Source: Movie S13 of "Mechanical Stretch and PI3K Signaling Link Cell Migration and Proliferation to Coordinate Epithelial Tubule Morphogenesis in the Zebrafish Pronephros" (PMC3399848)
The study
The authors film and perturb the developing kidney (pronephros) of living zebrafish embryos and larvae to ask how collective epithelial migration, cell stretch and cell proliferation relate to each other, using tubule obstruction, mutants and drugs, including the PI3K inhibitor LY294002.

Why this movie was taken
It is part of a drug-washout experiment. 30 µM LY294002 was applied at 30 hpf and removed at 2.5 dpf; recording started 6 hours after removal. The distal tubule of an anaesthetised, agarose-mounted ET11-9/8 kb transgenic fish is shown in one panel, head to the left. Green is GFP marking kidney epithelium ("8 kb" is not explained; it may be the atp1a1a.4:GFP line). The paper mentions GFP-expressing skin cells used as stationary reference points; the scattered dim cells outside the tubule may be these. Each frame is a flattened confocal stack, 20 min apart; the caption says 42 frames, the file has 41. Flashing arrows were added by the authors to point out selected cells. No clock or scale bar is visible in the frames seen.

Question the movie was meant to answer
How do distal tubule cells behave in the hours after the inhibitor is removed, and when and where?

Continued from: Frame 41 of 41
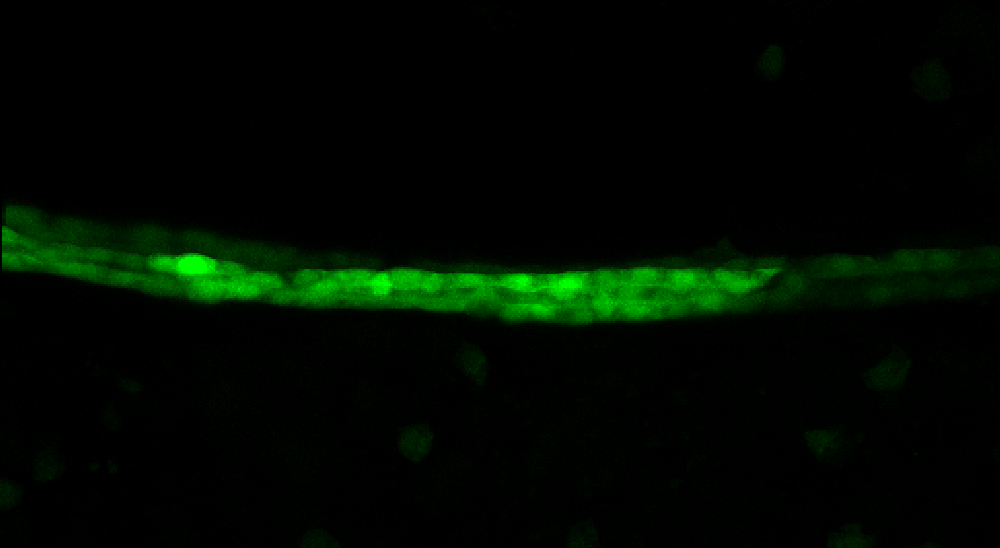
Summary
The distal pronephric tubule is a sealed epithelial tube whose cells, in untreated embryos, migrate collectively toward the head. From 0 to about 8 h of recording (6 to 14 h after LY294002 removal), the GFP-positive cord moved headward past the skin cells by some two and a half cell-body widths, fastest in the first two hours and slower from about 5 h. Neighbours stayed joined, but advanced unevenly and probably slid a little past one another. From about 8 h to 11 h the movement reversed: the cord slipped tailward by about a fifth of its advance, late on mostly at its tailward end while the headward end held. It then rested until the end at 13 h 20 min, apart from local sliding. The wall showed no break.

Cells also rounded and divided. A cell marked at 7 h 20 min rounded, showed two lobes at 9 h and was replaced by two rounded bodies at 9 h 20 min; these respread, drifted apart and could be followed to the end. A cell marked at 11 h probably became two bodies by 12 h 40 min. The cells marked at 2 h and 5 h 20 min showed weaker signs, a notched dome at 3 h 20 min and a split oval at about 6 h 20 min. An unmarked cell farther tailward may have divided at about 2 h.

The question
The movie answers most of it. Headward migration is clear in frames 1, 7 and 16, slows through frame 24, turns by frame 29, and is partly undone by frame 41. Each of the four marked cells rounds or partitions within one to two hours of its arrow, and all lie in the headward half of the strongly labelled stretch. Only frames 28 to 29 are close to certain as a division; frames 36 to 39 are probable, and frames 10 to 11 and 19 to 21 possible. If these all count, divisions fall about 9, 12, 15 and 19 h after washout, both during migration and after it ends, so the movie does not show division waiting for migration to stop. In injured pronephros, migration comes first and proliferation rises more than a day later (PMC4092191).

The movie cannot show that washout restored either behaviour. In the companion recording made 24 h into treatment, the tubule also advances headward past the yolk, so migration here need not be a release from the drug. Whether division rose would need matched counts with and without it.

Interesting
1. The late slip is uneven along the cord. From frame 29 to 34 the tailward bodies move back by about half a cell body's width while the headward end barely shifts, so the cord lengthens a little. Later the end cell's point extends farther tailward. The tailward part may be relaxing or stretching. Confidence is good for the uneven slip and moderate for the point, because that edge may also enter the imaged depth. Tracking labelled nuclei in three dimensions and cutting the tubule by laser to measure recoil would test this.

2. Cells look flatter and more drawn out in frame 1, and more compact and cobbled in frame 41. Stretch may fall as migration ends, or cells may be added. Confidence is low, since depth changes blur outlines. A membrane marker with cell counts and shape measurements would separate these.

3. A small bright spot lies between two bodies after the split in frame 29 and after the possible split in frame 20. It could be the bridge between new daughters, or cytoplasm of an overlapping neighbour. Confidence is moderate for the pattern and low for its cause. A histone and a midbody marker imaged every few minutes would decide it and would settle the weaker divisions.

